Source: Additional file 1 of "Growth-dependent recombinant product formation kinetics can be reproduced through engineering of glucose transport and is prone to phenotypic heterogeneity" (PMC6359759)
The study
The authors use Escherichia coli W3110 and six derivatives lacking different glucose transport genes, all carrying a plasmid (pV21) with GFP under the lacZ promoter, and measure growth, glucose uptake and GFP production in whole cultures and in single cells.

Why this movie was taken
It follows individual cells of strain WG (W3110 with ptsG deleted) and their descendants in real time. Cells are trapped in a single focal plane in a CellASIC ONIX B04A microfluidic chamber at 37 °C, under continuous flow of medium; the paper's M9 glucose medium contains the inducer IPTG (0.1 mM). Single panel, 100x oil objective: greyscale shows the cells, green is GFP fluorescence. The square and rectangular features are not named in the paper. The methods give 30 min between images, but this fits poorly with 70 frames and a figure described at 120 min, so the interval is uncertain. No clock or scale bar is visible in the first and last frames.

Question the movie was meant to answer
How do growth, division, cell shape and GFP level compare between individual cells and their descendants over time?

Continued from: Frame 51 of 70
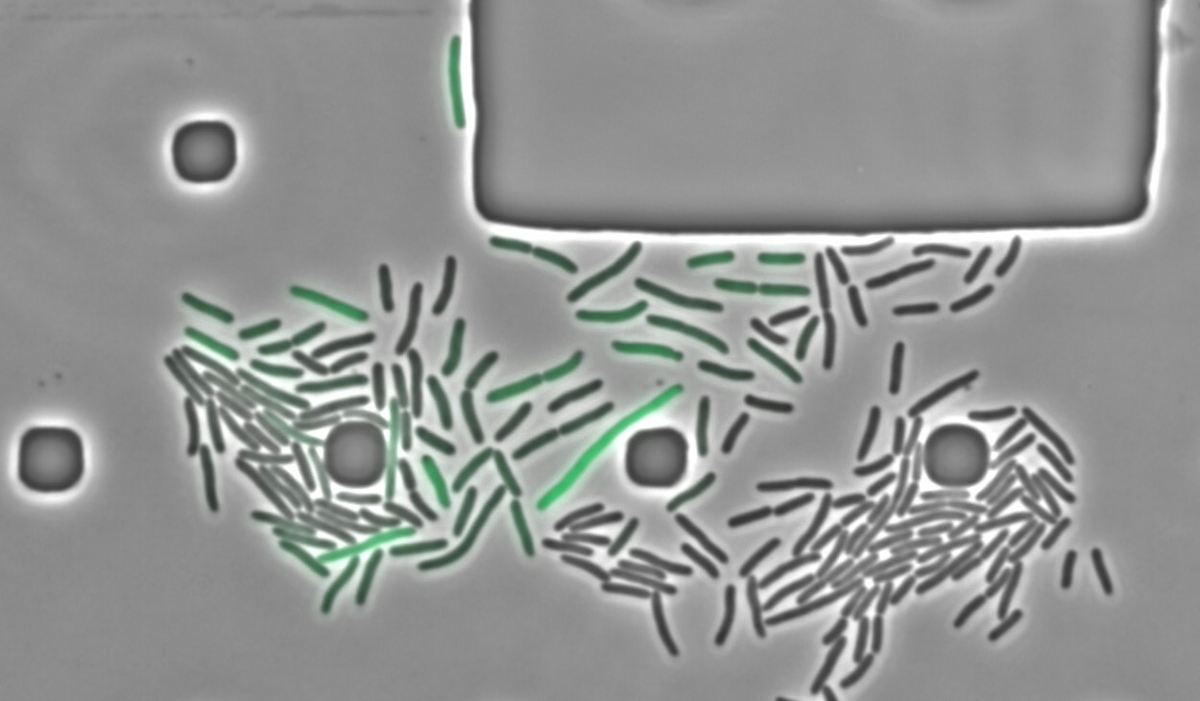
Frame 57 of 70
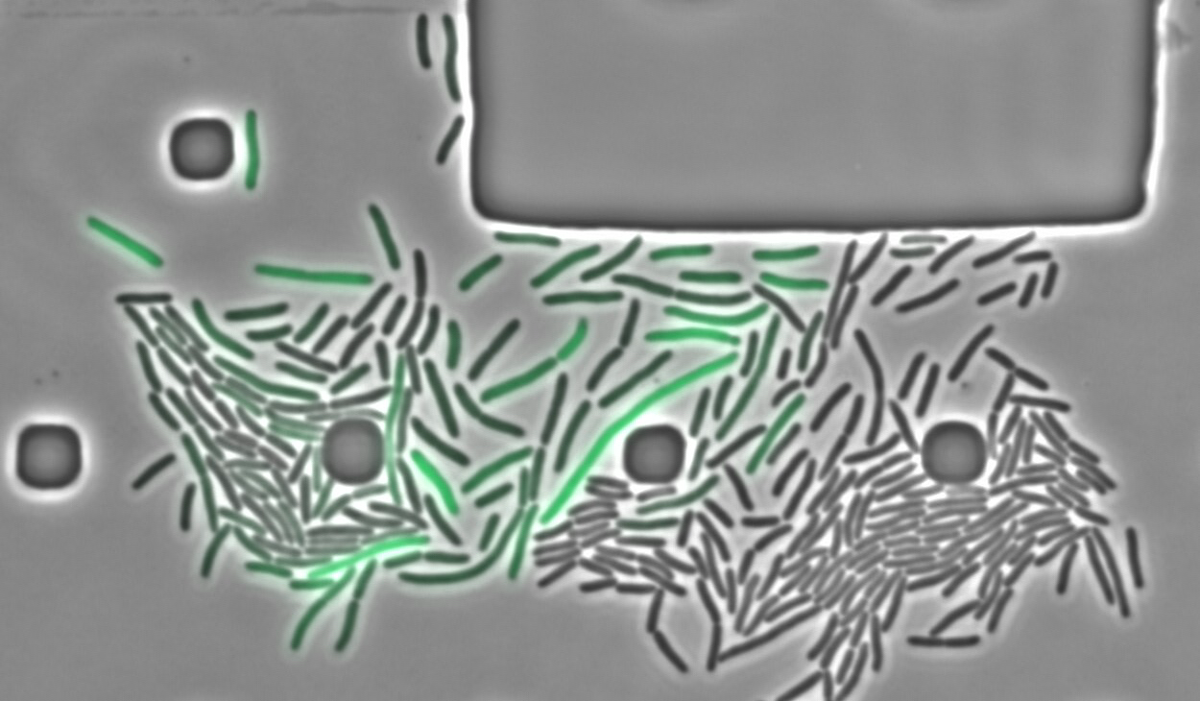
GFP accumulation is spreading to more cells, again alongside lengthening without division. Two moderately positive rods beneath the block brighten more than their neighbours and lengthen by about a third to a half without dividing. Because they brighten while gaining volume, net GFP synthesis is outpacing dilution. A self-reinforcing switch, such as LacY-driven IPTG uptake, or a rise in plasmid copies could do this; neither is visible.

The brightest cell lengthens by about 40% in six frames, a doubling near 13 frames, still without a visible septum. The pattern is not confined to it: separable strongly positive rods now double in length in roughly 14 frames, against about 9 for weakly positive or undetected ones, so high GFP goes with slower elongation as well as later division. The bright rod at the support lineage's lower edge gains about a quarter, also undivided. A dim rod beside the middle support divides by about frame 56.

The free lineage keeps multiplying without detectable GFP, and its cells now meet the support lineage around the middle support. Two positive rods lengthen at the support lineage's outer edge, then break away after frame 54, while a dim rod slides around the block's corner. Such transport, probably by flow, further blurs ancestry.

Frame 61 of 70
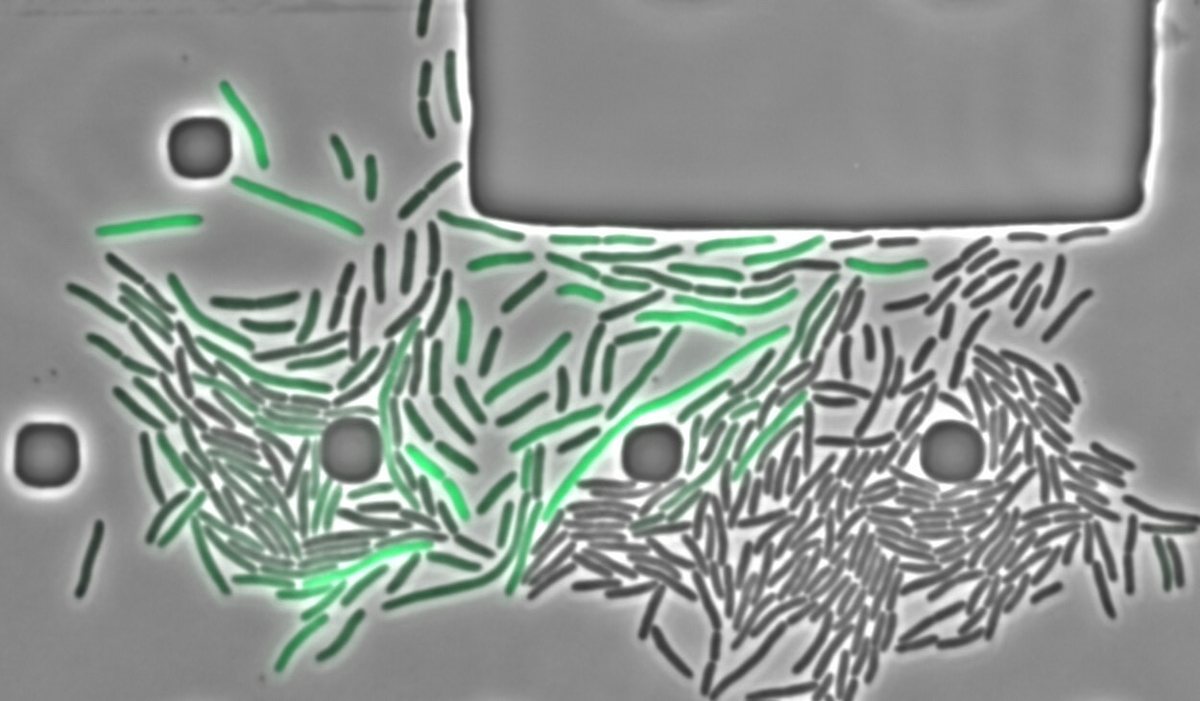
The GFP-rich cells keep elongating slowly, even in open medium, so crowding alone cannot explain the defect. Three strongly positive rods drifting free of the support lineage each lengthen by about a quarter in four frames, implying a doubling near 13 frames, and none splits. Close by, a much dimmer rod constricts by about frame 60, and its daughters have separated a frame later. A cell-intrinsic cause, such as expression burden or a division-blocking stress response, therefore fits better, though neither is visible. The brightest filament gains about a fifth, still without a septum.

High GFP nevertheless does not always block division. A short rod beside the support lineage's own support, born by about frame 46 and now at least as bright as the filament, shows a clear constriction by frame 59. It has taken well over a dozen frames to reach an ordinary division length, so its cycle is stretched rather than stopped.

Nor is high GFP required for long cells: a curved, GFP-negative rod near the free lineage's support, more than twice its neighbours' length, keeps growing without dividing.

The free lineage keeps multiplying and packs the gap between the two supports, still without detectable GFP. Two weakly positive rods appear abruptly beyond its outer edge at frames 60–61, probably incomers rather than relatives switching on.

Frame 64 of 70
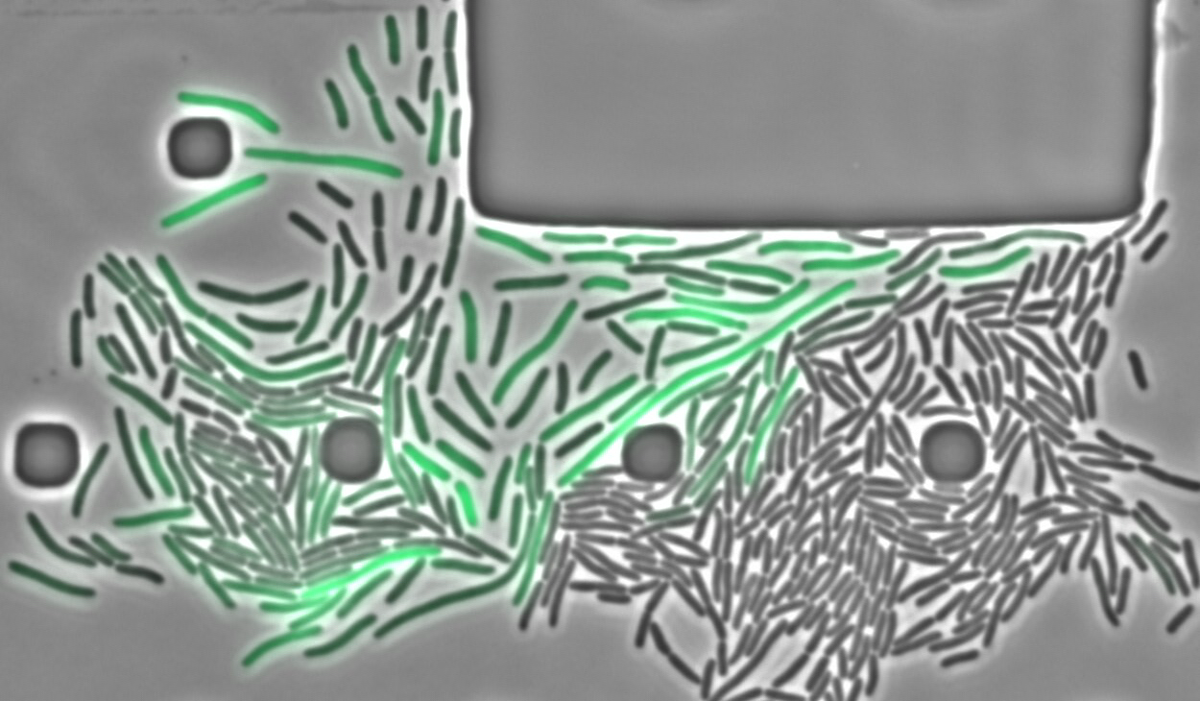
The two lineages now press directly together, yet their expression states stay separate. Over three frames the free lineage multiplies into the last open space below the large block, and its cells form small aligned patches turned at different angles, as expected when elongating rods push on one another. These cells still lack detectable GFP while touching positive rods, so sharing medium and close contact does not equalise expression. An inherited, cell-intrinsic difference fits best; plasmid loss would explain it, but failed induction is not excluded.

One of the brightest cells now divides. The constricted rod beside the support lineage's support separates into two bright daughters by about frame 63, at least 16 frames after its own birth, against about seven to nine for dim cells. Extreme GFP can therefore delay division without abolishing it.

Other GFP-rich cells still enlarge slowly. The three drifting rods gain only about 5–15% and none divides. The longest filament gains roughly 10–15%; a dimmer rod presses against its flank, but its own fluorescence runs unbroken from end to end, so it is still one cell.

Positive rods shift along the block, probably pushed by growth and flow. Others appear abruptly at its left flank and near the leftmost support, so they cannot be counted as newly induced.

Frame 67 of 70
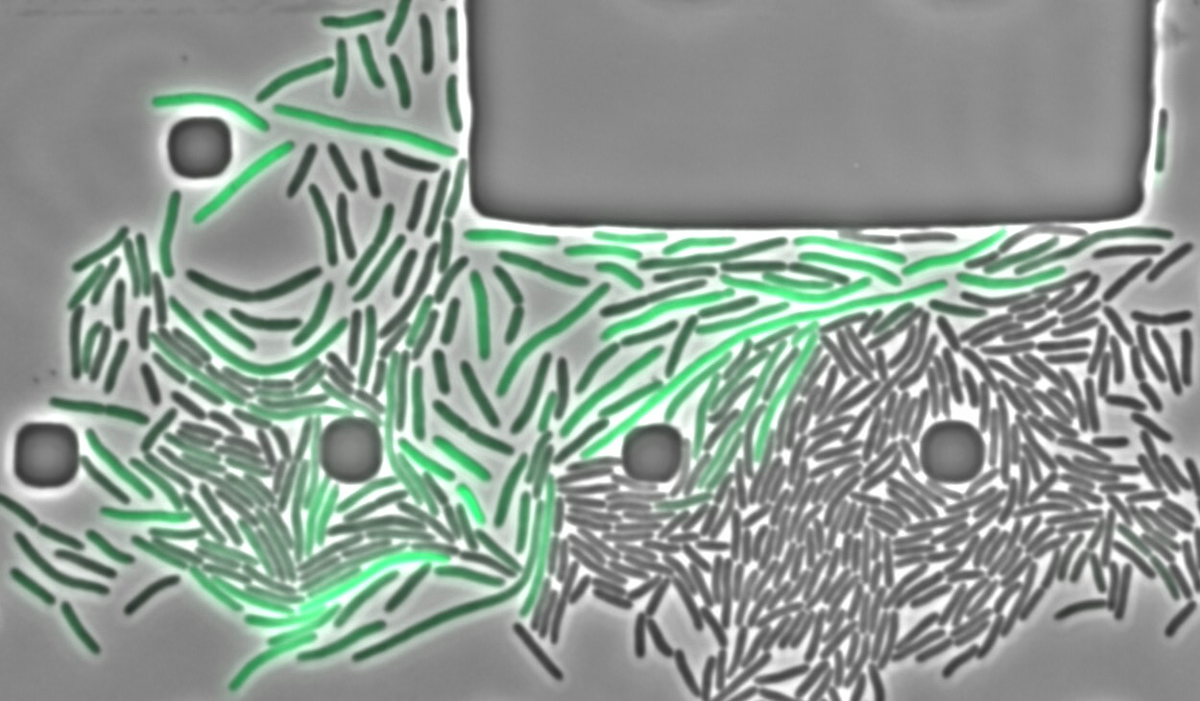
The free lineage's growth is now rearranging the packed population as well as enlarging it. Its GFP-undetected cells fill the channel between their support and the chamber's right side. Next to the large block, toward its open corner, rods that stood upright at frame 65 mostly lie along the wall by frame 67, while those deeper in the pack stay steep. Multiplying cells probably push one another toward the open exits, and shear beside the wall aligns them. GFP-positive rods sandwiched along the wall slide the same way, yet the negative cells touching them stay negative, further supporting an inherited difference.

The three bright drifting rods lengthen by about 10–20% without splitting, the longest gaining most. The longest filament by the middle support also remains one unbroken cell under compression. Of the two bright daughters beside the first support, the brighter barely lengthens, so the strongest GFP again goes with the slowest growth. A much dimmer long rod at the support lineage's lower edge gains about a fifth, also without a visible septum, so high GFP is not required for delayed division.

A weakly positive rod appears abruptly on the block's right flank at frame 67, probably carried there.

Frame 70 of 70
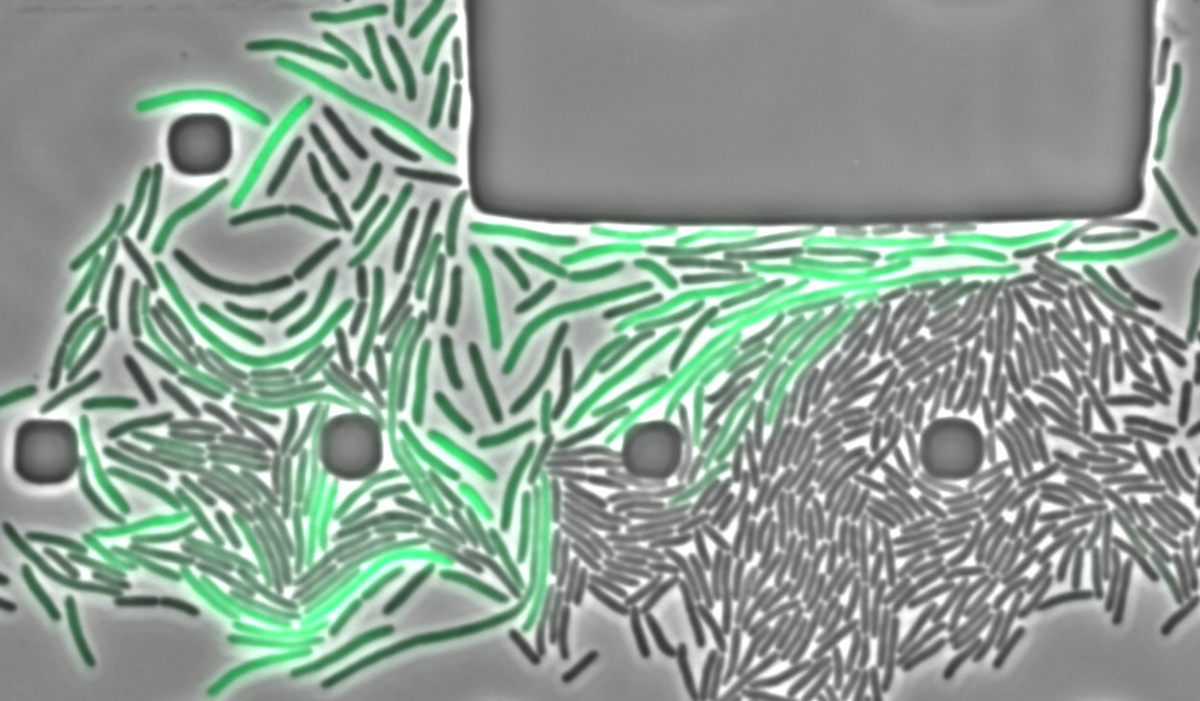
The GFP-undetected lineage is squeezing its neighbours mechanically as it multiplies. Its rods close the gaps around their support and push toward the large block, so the layer of GFP-positive rods along the wall becomes thinner and slides toward the open corner, with one bright rod reaching it between frames 69 and 70. The negative rods that lay along the wall at frame 67 swing back, and by frame 70 most stand steeply against the positive layer, so that alignment was transient; growth pressure from below probably turned them. Glow overlaps in this compressed layer, so its extra brightness need not mean new synthesis.

The three bright drifting rods lengthen by only about 10% and none splits. By contrast, a long, dim, curved rod near them appears to divide by frame 70. High GFP therefore still goes with slow elongation and late division, though cause and effect remain unresolved.

Over the movie, close relatives begin nearly synchronous, then diverge in size and expression. The free lineage's lasting lack of GFP fits plasmid loss in its founder, but only if the medium does not select for the plasmid; stably failed induction remains possible. Its separable rods elongated no faster than weakly positive ones earlier on, so growth rate does not decide between these. Weakly positive rods at its outer edge are probably incomers.

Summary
*E. coli* lacking PtsG still grows and divides here, presumably on glucose taken up through other transporters. Three founders elongate from frame 1 at matching rates. Divisions begin around frames 4–10, and cells then double about every six to nine frames through frame 28, nearly in step among close relatives in the free lineage. Rods push their neighbours as they grow, making staggered rows around the supports and small, shifting aligned patches by frames 64–70.

The lac-driven GFP reporter diverges between and within lineages. The support lineage starts faint. One branch of it fades below detection by about frames 22–25, while a branch from the same founder yields its brightest rod by frame 37. Synthesis in the bright cells exceeds dilution, and most elongate for many frames without visible division. Many dimmer relatives keep dividing. The lone founder's lineage shows no detectable GFP, keeps multiplying and, by frames 67–70, compresses positive rods against the block. Flow probably removes cells and brings in others, so later counts and ancestry are unreliable. The frame interval is unknown, but this doubling pace favours minutes rather than 30 min.

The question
The movie answers it partly. Frames 1–28 show closely related cells with similar growth, division timing and rod shape, with modest drift, although GFP already parts between branches of one founder. Frames 37–64 show that uniformity fails: GFP differs strongly among neighbours in the same medium. In frames 50–57, separable strongly positive rods double in length in roughly 14 frames, against about 9 for weakly positive or undetected ones. The longest filament never visibly divides, but an equally bright rod does divide around frames 59–63, after a cycle about twice as long as its dim relatives'. Long dim or negative rods show that high GFP is not required for delay, and moderately positive rods do divide (frames 49–51). The free lineage stays negative beside positive cells (frames 64–70). There are only two lineages; overlap, drifting cells and unknown timing prevent full pedigrees or absolute rates. Without other strains, no effect can be assigned to ptsG loss.

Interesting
1. One lineage never shows GFP, even touching positive cells, and a branch of the other fades below detection as it divides. Plasmid loss or a stably uninduced state could explain both. In other work without selection, plasmid-free cells overgrow plasmid carriers (PMC3061898), yet these undetected rods elongate no faster than weakly positive ones. An inherited cause is likely; which one is uncertain. Recover these cells, test for plasmid and resistance, and re-induce with a higher IPTG dose.

2. The brightest rods elongate slowly and divide late or not at all. Expression burden, an SOS response, or retention of GFP by cells that were already slow are possible. The association is moderately sure; its direction is unknown, and one bright rod that divides at ordinary length argues against GFP level alone blocking septation. Image FtsZ and an SOS reporter while varying IPTG, and compare a promoterless plasmid.

3. GFP rises late and unevenly after generations of faint signal. LacY-driven positive feedback or changing plasmid copy number could create this split; modelling of IPTG entry favours LacY transport over diffusion (PMC10639102). Local glucose depletion with higher cAMP might contribute. Late heterogeneity is clear, but its mechanism is a guess. Test in lacY-deleted cells, with a chromosomal single-copy reporter and labelled plasmids, and vary flow and glucose.

